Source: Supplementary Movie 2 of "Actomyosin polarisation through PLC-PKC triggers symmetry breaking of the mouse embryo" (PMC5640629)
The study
The authors culture preimplantation mouse embryos and use inhibitors, injected mRNAs and light-controlled proteins to ask how the cells (blastomeres) become polarised at the 8-cell stage. Around this stage embryos normally also compact: neighbouring cells flatten against each other and their contacts lengthen.

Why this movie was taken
It is the drug-treated half of a pair; Supplementary Movie 1 shows embryos given only the solvent, DMSO. Here the embryo is cultured with U73122, an inhibitor of phospholipase C (PLC), applied from the 4-cell stage onwards; the yellow label reads "PLC inhibitor". It is a single greyscale panel that looks like transmitted light, with no fluorescent marker mentioned. Filming runs from the 4-8 cell stage to the 8-16 cell stage. The movie description gives 25 min per frame (the general methods say 20 min for live imaging); there are 51 frames and no printed clock. Scale bar 15 µm.

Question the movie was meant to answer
With PLC inhibited, how do cell shape, cell-cell contacts and cell division proceed over this period?

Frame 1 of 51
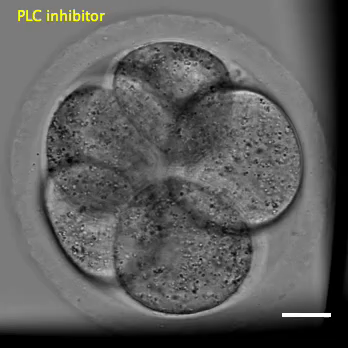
This preimplantation mouse embryo sits inside its zona pellucida, the glycoprotein shell that holds the blastomeres together before they adhere tightly. Normally, at the 8-cell stage, E-cadherin adhesion and cortical actomyosin tension, which is higher at the free surface than at contacts, flatten the cells together (compaction). Each blastomere also builds an actin- and Par-protein-rich apical domain facing outward, and the next divisions can then give outer and inner cells different fates. PLC cleaves the membrane lipid PIP2 into IP3, which releases calcium, and DAG, which activates protein kinase C, a plausible route to cortical actomyosin. U73122 tests whether the embryo needs that step, although the drug can have off-target effects. Unlabelled transmitted light reports shape, contacts and division, but not polarity itself.

The embryo is uncompacted now. Its blastomeres bulge as separate, rounded domes with deep clefts where neighbours meet, as expected this early, so this is not yet a drug effect. About five or six cells can be made out, some overlapping in depth. The two largest, roughly 40 µm across, are probably 4-cell blastomeres yet to divide, while the smaller ones are probably new 8-cell-stage daughters, which would place the embryo partway through its third cleavage. The granular cytoplasm and smooth cell outlines suggest healthy cells.

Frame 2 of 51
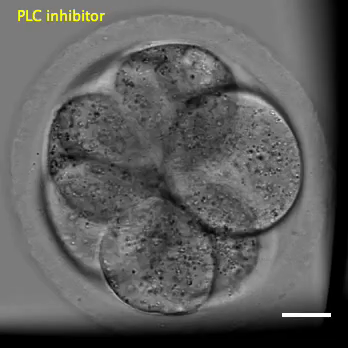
The embryo is still moving through its third cleavage, and one of the two large blastomeres has probably just divided. Where a single rounded cell about 40 µm across sat, there is now a cell of about 35 µm in front, with part of another showing beside and behind it. Halving the volume of a 40 µm sphere gives daughters of about 32 µm, so the size roughly fits. No cleavage furrow was caught, but at about 25 min per frame, cytokinesis could fall between frames. A hidden neighbour exposed by the cells shifting is the alternative. If this is a division, the spindle and contractile ring still work in this cell under U73122.

The other large blastomere remains round and apparently undivided, as expected of asynchronous cleavage. Its neighbours have shifted and changed outline, perhaps accommodating the division. Free surfaces still bulge and deep clefts persist, so there is no compaction yet, which is normal this early.

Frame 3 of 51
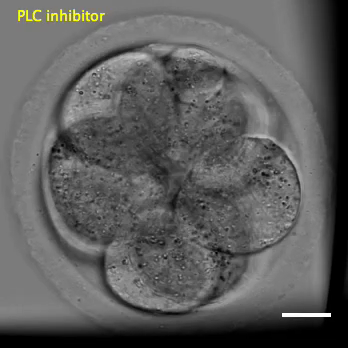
The last large blastomere has probably now divided, so the embryo is at or close to the 8-cell stage. In its place is a rounded cell about 36 µm across, down from roughly 44 µm and close to the drop expected when volume halves. A blurred outline beside it, toward the zona, may be its sister lying at another depth. No furrow was caught, so a tilt of the original cell cannot be excluded. If this is a division, cytokinesis has again gone through under U73122.

The blastomeres also rearranged inside a stationary zona: a broad dome now fills what was a fluid-filled gap on the opposite side of the embryo, and neighbouring boundaries have moved. Mitotic rounding and the separation of daughters probably pushed these loosely attached cells around. Their free surfaces still bulge and notches remain between them. This is still uninformative about the drug, because compaction normally begins hours after this cleavage.

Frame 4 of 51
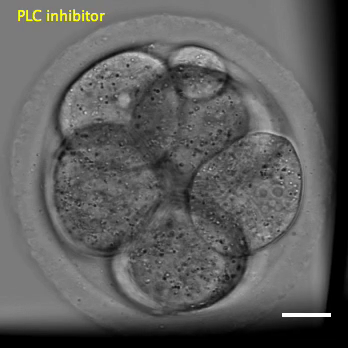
The blastomeres are settling after third cleavage, probably rounding up as spherical daughters with little adhesion between them. Over about 25 minutes, outlines that were angular and pressed together have become smooth arcs, and the cells beside the central cleft now face it with convex surfaces. Cortical tension pulls each cell toward a sphere, and weak early contacts cannot yet flatten it. Some of this sharpening could come from cells tilting or shifting in depth.

One blastomere, about 34 by 38 µm, now shows a cluster of small ring-like bodies, probably nucleoli in a re-formed interphase nucleus, which would fit mitosis being complete in that cell. The round body about 17 µm across under the zona is too small for a blastomere and is probably a polar body, so it should not be counted as one of the smaller daughters. The embryo remains uncompacted, still expected this soon after division and not yet evidence of PLC inhibition.

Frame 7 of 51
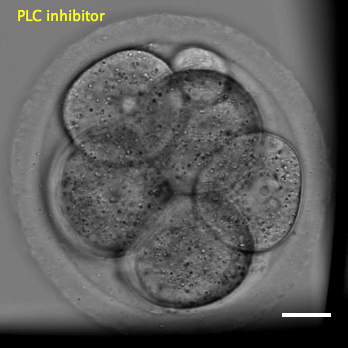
The embryo is in early 8-cell interphase, with its blastomeres still repacking inside the zona and none visibly dividing over these roughly 75 minutes. The blastomere with the visible nucleus supports the earlier reading that it has left mitosis: its cluster of small round bodies gives way to two or three prominent ones in a clear, granule-free area. These are probably nucleolar precursor bodies fusing as the nucleus matures, although some may simply have left the focal plane.

Neighbours have slid over one another, and the central cleft has narrowed steadily to a thin line where two blastomeres now appear to meet. Another blastomere has bulged outward along the zona, filling a fluid gap. Cell spreading, early adhesion or shifts in depth could each bring cells together this way. It is not compaction, because the free surfaces remain domed and notches persist between cells. That is still normal so soon after cleavage, so it does not yet reveal a PLC effect.

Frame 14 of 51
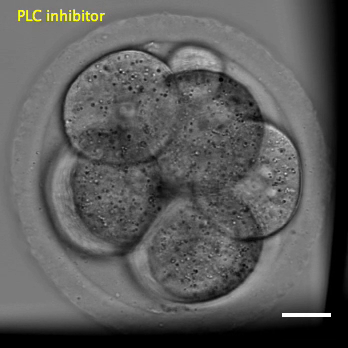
The embryo is in a quiet stretch of 8-cell interphase, with no blastomere visibly dividing over nearly three hours. The clear nuclear area with one or more nucleoli persists in the blastomere followed earlier, and a nucleolus-like ring shows in another, so those nuclei are probably intact.

The blastomeres still slide past one another by about 3 µm, somewhat faster in the first hour and more slowly, but without stopping, afterwards. The upper right of the embryo shows it best: one cell's edge now lies across the neighbour that overlapped it before. Mechanical settling after cleavage or limited adhesion could produce this. Clear crescents widen beside two granular cell bodies, either because underlying neighbours are exposed or because organelles have left the cell edge.

The thin central line has become a blurred dark cleft, weakening my earlier suggestion that two blastomeres met there. Free surfaces remain strongly domed and notches deep, so contacts have not clearly lengthened. Some four to five hours after the last presumed division, untreated embryos may be beginning to compact; PLC inhibition could be delaying this one, but normal variation still explains it.

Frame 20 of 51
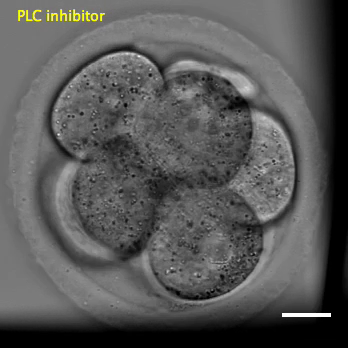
The blastomeres remain in 8-cell interphase and uncompacted. For about two hours no cell rounds up or cleaves, and the only clear motion is a slow creep of the right-hand cell, by about 2 µm. Then, within one 25-minute interval, the upper left blastomere that overlapped its neighbours loses its full circular outline, and its neighbour appears as a nearly complete sphere. The zona's surface pattern changes abruptly at the same moment, although it had been almost constant before. The whole embryo in its shell has therefore been tilted or is seen at a new focal level, so this is not active flattening. The nucleolus-like ring disappears from one cell while a clear nuclear area appears in another because a different optical section is in view.

The rounded cap under the zona now appears as part of a crescent about 27 µm long, so my polar-body identification is less certain; it may be the edge of a deeper blastomere, or a polar body lying end to end with one.

Free surfaces remain domed and the clefts sharp about seven hours after the last presumed division. The solvent-treated partner embryo had already flattened into a smooth outline by this age, which makes delayed compaction under U73122 the more plausible reading, with one embryo on each side.

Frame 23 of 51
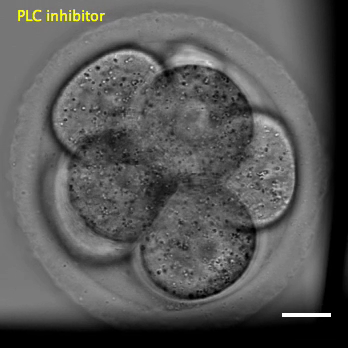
The embryo remains an uncompacted 8-cell-stage embryo in interphase, and over about 75 minutes its blastomeres shift by only about 2 µm. The blastomere that appeared as a near-complete sphere at the last change keeps its round outline, about 34 µm across, and a clear area roughly 10 µm wide in its centre sharpens, probably an intact nucleus. The nuclear area also persists in the blastomere across the central cleft, so neither shows signs of entering mitosis. Its upper left neighbour, which used to lie over it, does not regain its full circle and still looks overlapped. The earlier abrupt change has therefore lasted, as expected if the embryo settled in a new tilt or is being viewed at a new depth.

The cap under the zona shortens from about 27 to 17 µm within one frame, so it could still be a polar body; its identity stays open.

One boundary beside the central cleft looks fairly straight, perhaps a modest adhesive contact, but outer surfaces stay domed and notches deep. About eight hours after the last presumed division, the solvent-treated embryo of the pair had compacted. Persistent rounding fits free-surface tension not sufficiently outweighing tension at contacts under U73122, though this movie measures neither.

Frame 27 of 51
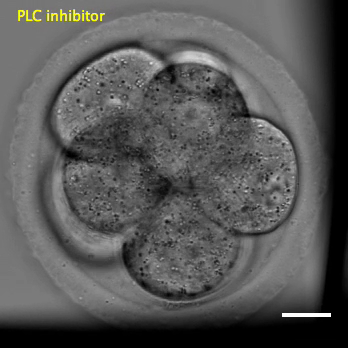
The blastomeres are sliding past one another without a net lengthening of their contacts. Over about 100 minutes, the blastomere below the central cleft slides 4-5 µm sideways, at a fairly even pace, while its right-hand neighbour moves about 2 µm toward it. Up to about halfway, the lower cell's full arc lies across this neighbour; by the end, a nearly straight boundary about 15 µm long replaces it, with the neighbour's edge now the sharper one. The upper blastomere likewise loses its complete circle on that side. E-cadherin contacts spreading as cortical tension falls there could look like this, but a change in which cell overlaps which explains it as well, and the embryo's outer outline gets no smoother.

Outer surfaces remain domed and notches deep about ten hours after the last presumed division. In normal mouse embryos the angle between neighbouring cells widens from about 87° to 147° during this stage (PMC8096435), and nothing comparable is seen here. A brief or partial local contact remains possible.

The upper blastomere keeps its nuclear area and nucleolus, indicating interphase. The lower one's nuclear area fades, but without rounding this may only be a depth shift.

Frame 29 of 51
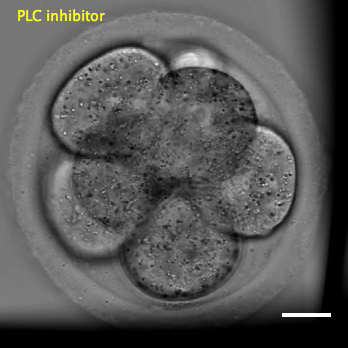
The blastomeres are sliding over one another as loosely coupled cells, still in 8-cell interphase. Over about 50 minutes, the two cells lying over their neighbours shift by roughly 3 µm, while the zona and its surface specks stay put and sharp, so the cells are moving inside the shell rather than the focus drifting. The pale crescent beside the left-hand blastomere sharpens into a granule-filled cell, so this crescent is an exposed neighbour, not a cell edge cleared of organelles.

The upper blastomere again shows a convex edge across its right-hand neighbour. The boundary below the central cleft is still traceable but no longer one sharp straight line: a blurred edge and a dark notch now lie between the two cells. Both changes fit overlapping cells tilting over one another better than a contact that is growing.

Free surfaces stay domed nearly 11 hours after the last presumed division, fitting poor or delayed compaction under U73122. No cell divides; the upper nucleus remains visible but its nucleolus blurs, probably through tilting.

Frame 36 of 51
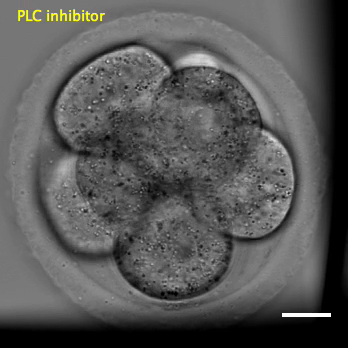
The blastomeres remain loosely packed and rounded, with no sustained compaction or division over about three hours. Each cell jostles by only 1-2 µm, and the outer domes and the deep notches between them are as pronounced as before. Neighbouring domes still meet at roughly 85-105°, close to the 87° at which normal mouse embryos start the 8-cell stage and far from the 147° they reach (PMC8096435). The boundary between the upper blastomere and its right-hand neighbour alternates between sharp and blurred, and so does the one below the central cleft, so those edges are probably cells tilting over one another.

It is now almost 14 hours since the last presumed cleavage. The solvent-treated embryo of the pair had compacted within about seven hours of its last third cleavage, so failed or strongly delayed compaction under U73122 is now the better reading, from one embryo on each side. Persistently high tension at contacts, low tension at free surfaces or weak adhesion could each explain it. The upper blastomere still shows its clear nuclear area, so it is probably still in interphase, although the fourth cleavage should be near; a slowed cell cycle is possible but not established.

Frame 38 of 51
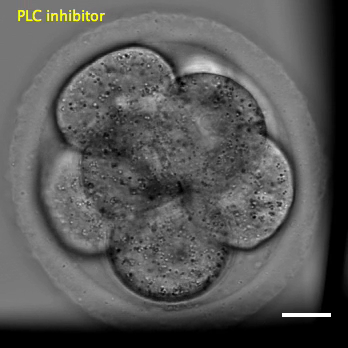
The blastomeres are shifting round together inside the stationary zona, still with no visible division or complete compaction. Over about 50 minutes, the upper cell's outer dome shifts about 2 µm toward its right-hand neighbour. That neighbour moves about 3 µm down over the flank of the lowest cell, faster in the second half, while the lowest cell shifts slightly the opposite way. This shared direction fits a partial roll of loosely linked cells.

The indentation between the right-hand and lowest cells moves outward by about 3 µm, and a short, straighter boundary sharpens at the central cleft. These changes could be the start of late, local contact spreading, but the roll could produce the same appearance. The remaining notches and domed surfaces persist, so strongly delayed or failed compaction under U73122 still fits best. The upper cell's clear area retains a curved edge, probably its nuclear envelope or a nucleolus, so that cell is probably still in interphase.

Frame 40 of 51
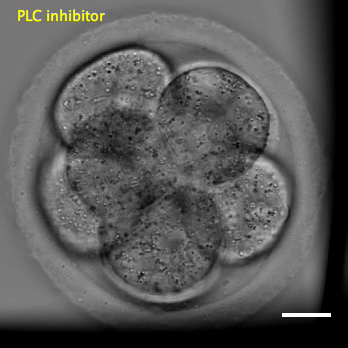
The loosely coupled blastomeres roll past one another again inside a stationary zona, mostly in the last 25 minutes, and stay uncompacted. The right-hand cell and its notch with the upper cell shift about 4-5 µm toward the lowest cell, the lowest cell moves sideways and slightly inward, and a left-hand overlapping cell pushes about 4 µm outward, a mostly shared direction of rotation. The upper and lowest cells now show nearly complete, convex outlines where they overlap neighbours. This argues against my suggestion last time of late contact spreading, and fits cells still tense and weakly adhered more than 15 hours after the last presumed cleavage.

The upper cell also looks rounder, about 34 by 36 µm, and its clear nuclear area is no longer distinct. Mitotic rounding with nuclear envelope breakdown would explain both, and fourth cleavage is due, but tilting could too. The lowest cell keeps a smooth, granule-poor patch, probably its nucleus. No cell has visibly cleaved.

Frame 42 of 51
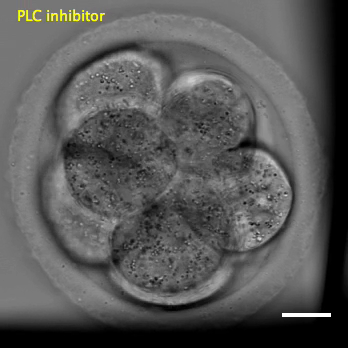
The embryo has probably begun its fourth cleavage, the move from 8 to 16 cells, roughly 16 hours after the last presumed third-cleavage division. The upper blastomere first becomes a nearly perfect sphere about 35-36 µm across with a crisp outline and no distinct nucleus, which strengthens the mitotic rounding suggested last time. One 25-minute interval later, a cell only about 28 µm wide occupies its place, the width expected when that volume halves, and it covers less of its right-hand neighbour. Its sister may be the poorly outlined material toward the embryo centre, or the pale dome now showing beneath it. No furrow was caught, so rolling is still possible. If this is a division, U73122 has not blocked entry into mitosis or cytokinesis, and the cell cycle has gone on without compaction.

The left-hand overlapping blastomere now shows an almost complete circle, about 34 µm across. It may be rounding for mitosis too, or may just be newly exposed. Deep notches persist, so the embryo appears to be dividing without first compacting.

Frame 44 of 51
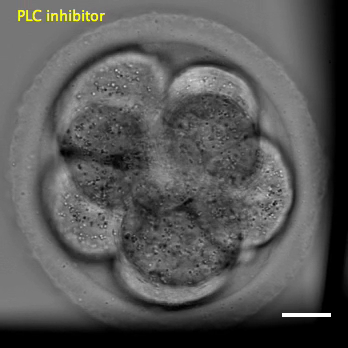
The embryo is continuing its fourth cleavage, and a second blastomere has probably divided. The left-hand overlapping cell stays a nearly complete sphere about 34 µm across for the first 25 minutes, then loses its inner half within the next 25. A body about 24 µm wide is left against the zona side, with blurred material and a new convex edge toward the embryo centre, perhaps its sister. This supports mitotic rounding over mere exposure, although no furrow was caught and tilting remains possible.

The upper cell's division also looks firmer, because two rounded outlines of daughter size, about 27 and 30 µm across, now occupy its place, the inner one also overlapping the right-hand neighbour. They may be sisters. However, a pale rim already lay behind the mother cell on the zona side, so the outer one could instead be a deeper blastomere, leaving the second daughter hidden.

Spindle and contractile-ring function therefore probably persist under U73122. The convex domes meet at deep notches about 17 hours after third cleavage, so the cell cycle is apparently advancing without compaction. Whether the daughters differ in polarity cannot be seen here.

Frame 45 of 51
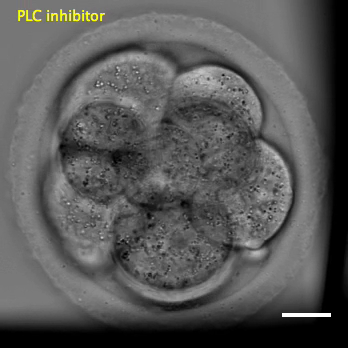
The embryo is continuing its fourth cleavage, and the left-hand body still reads best as one new daughter, with its sister probably toward the embryo centre, where a convex edge lies. The dark band that crosses this body from the zona side looks like a cleavage plane, but is more likely the notch between two deeper neighbours seen through the cell. It starts exactly where their outlines meet, and it already crossed the mother while she was a single, nearly complete sphere. The body is about 25 by 31 µm, close to the size of one daughter. Two small sisters side by side cannot be fully excluded.

The upper pair loses its crisp inner outline and blends with the central cells, probably through cells tilting or settling against neighbours. The notch between the two deeper upper cells moves outward by about 4-5 µm and becomes shallower. Contact spreading could do this, but repacking around divisions is as likely over 25 minutes.

The lowest cell, still about 35 µm wide, keeps its granule-poor patch, probably a nucleus, so it has apparently not yet divided. Cleavage is therefore asynchronous under U73122, and most outer surfaces remain domed.

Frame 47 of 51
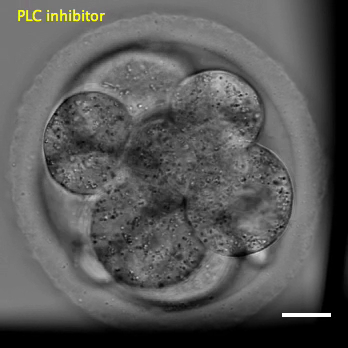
The blastomeres are repacking during the fourth cleavage as rounded, loosely coupled units. Most of the movement comes in the last 25 minutes, while the zona stays still: the left-hand body moves about 5 µm out to the zona and the lowest cell about 7 µm toward it. The right-hand cell emerges as a dome about 33-34 µm across, bulging against the lowest cell. Division forces may drive this partial roll.

The left-hand body now has one smooth outline, about 26 by 31 µm, with no notch where the dark band from its deeper neighbours crosses. This supports reading it as a single daughter, with the other toward the embryo centre.

The right-hand and lowest cells are still large, so probably undivided. The right-hand cell's clear centre could be a nucleus or spindle region. A boundary sharpens between these cells, but deep notches persist about 18 hours after the third cleavage, so compaction under U73122 remains poor.

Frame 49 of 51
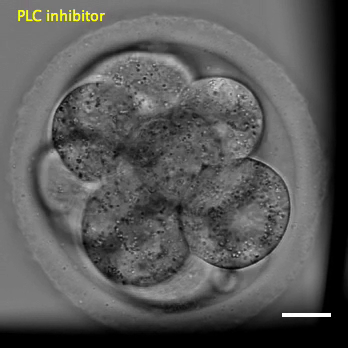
The right-hand blastomere is probably in mitosis, continuing the asynchronous fourth cleavage. In the first 25 minutes it draws clear of its neighbours as an almost full sphere, about 33-34 µm across. By the end, granules ring a faintly streaked clear zone roughly 12 µm wide in its outer half. Spindle microtubules exclude organelles, which favours a spindle over an interphase nucleus, though an intact nucleus or a changed optical section could look similar. It has not cleaved.

The embryo also rolls within the still zona: the left-hand body, right-hand cell and lowest cell shift about 3-4 µm in the same rotational sense, and a small body roughly 7 µm wide, perhaps a polar body, is carried along. A pale dome emerges and widens to about 21 µm between the left-hand and lowest cells, probably a deeper blastomere or new daughter rolled into view.

Domes and deep notches persist about 19 hours after third cleavage, so cell-cycle progress still seems separate from compaction.

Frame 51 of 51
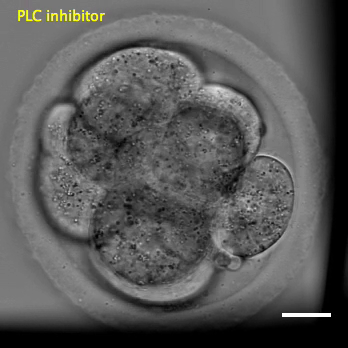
The right-hand blastomere has probably just divided, which supports reading its streaked clear zone as a spindle. It stays large for the first 25 minutes while the clear zone breaks up. By the next frame, a granular oval of about 24 by 31 µm stands in its place, close to the size expected when the volume halves, and a gap separates it from the lowest cell. The convex cell about 28 µm across toward the embryo centre may be its sister. No furrow was caught, so rolling could contribute.

The upper-right daughter briefly shows a round nucleus with a nucleolus, as expected after mitotic exit. The lowest cell also shows one before it blurs, so it was probably still undivided. Two pale, notched bodies along the zona may be daughters or deeper cells rolled into view.

The movie ends about 20 hours after the third cleavage, at 25 min per frame, with an embryo apparently between 8 and 16 cells and still deeply notched. Under U73122, division probably proceeds without sustained compaction; polarity and drug specificity remain untested here.

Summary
Normally, E-cadherin contacts and cortical actomyosin, tenser at free surfaces than at contacts, pull 8-cell blastomeres flat against each other. PLC, through calcium and protein kinase C, could help regulate that cortex. Under U73122, the embryo probably completed its third cleavage within the first 50 minutes (frames 1-3): its two large, 40-44 µm blastomeres gave way to cells of about 35 µm. Through a long interphase, to about 15 h (frames 4-37), nuclei were visible at times, and the blastomeres jostled as domes separated by notches. Some boundaries straightened or blurred around 11-12 h (frames 27-29) as overlapping cells slid, but no flattening followed. Fourth cleavage probably began near 17 h (frames 40-42), with cells rounding and then being replaced by smaller ones. It continued asynchronously to about 21 h (frame 51), leaving the embryo apparently between 8 and 16 cells and still notched. These times assume 25 min per frame; 20 min would shorten them by a fifth.

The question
In this embryo compaction fails while division probably continues. Domes still meet at roughly 85-105° in frames 29-36, with no upward trend; normal mouse embryos go from about 87° to 147° in this stage (PMC8096435). The DMSO embryo of the pair flattens within about seven hours of its last third cleavage, its outline becoming clearly smoother, whereas this outline shows no such sustained rise. Interphase frames are the better evidence, because mitotic rounding deepens notches by itself: a dividing cell bulges out of the compacted DMSO embryo too. Cells of roughly 34-36 µm give way to ones of about 24-31 µm (frames 40-44 and 49-51). No furrow was caught, and overlap and rolling prevent an exact count. The study's embryo expressing dominant-negative PLC also stays rounded through the 8-cell stage, which argues against a purely off-target drug effect. Each condition is a single filmed embryo, one focal plane cannot measure contact area, and polarity is not visible.

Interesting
First, compaction and division come apart. Both use myosin II: its maternal loss in mouse embryos weakens compaction and makes cytokinesis fail (PMC8096435), and U73122 destabilises cleavage furrows in insect spermatocytes (PMC1888687). Cleavage here probably survives, so PLC may matter for where or when the cortex tightens rather than for contractility itself, or inhibition may be partial. In human embryos, U73122 blocked polarisation with little effect on compaction (PMC8514238). Confidence in the dissociation is moderate to high, in its cause low. Myosin and RhoA reporters with contact-angle measurement would test it.

Second, blastomeres shift in a shared rotational sense inside a stationary zona, especially around presumed divisions (frames 40, 47, 49). Mitotic forces may turn a weakly bound embryo, but the DMSO embryo also shifts while its cells divide, so this need not be a drug effect. I am moderately sure of the movement but unsure of its cause. Tracking nuclei in 3D in both groups, with and without mitotic arrest, would help. The abrupt change at frame 20 is different: the zona's pattern changes too, so the whole embryo tilted or the focus moved.

Third, a cluster of small ring-like nuclear bodies becomes two or three larger ones between frames 4 and 7. Nucleolar precursor bodies may fuse after mitosis. Confidence is low to moderate, because some may have left focus; DMSO nuclei also show one to three such bodies. Z-stacks with a nucleolar reporter such as NPM1 would distinguish fusion from focus loss.

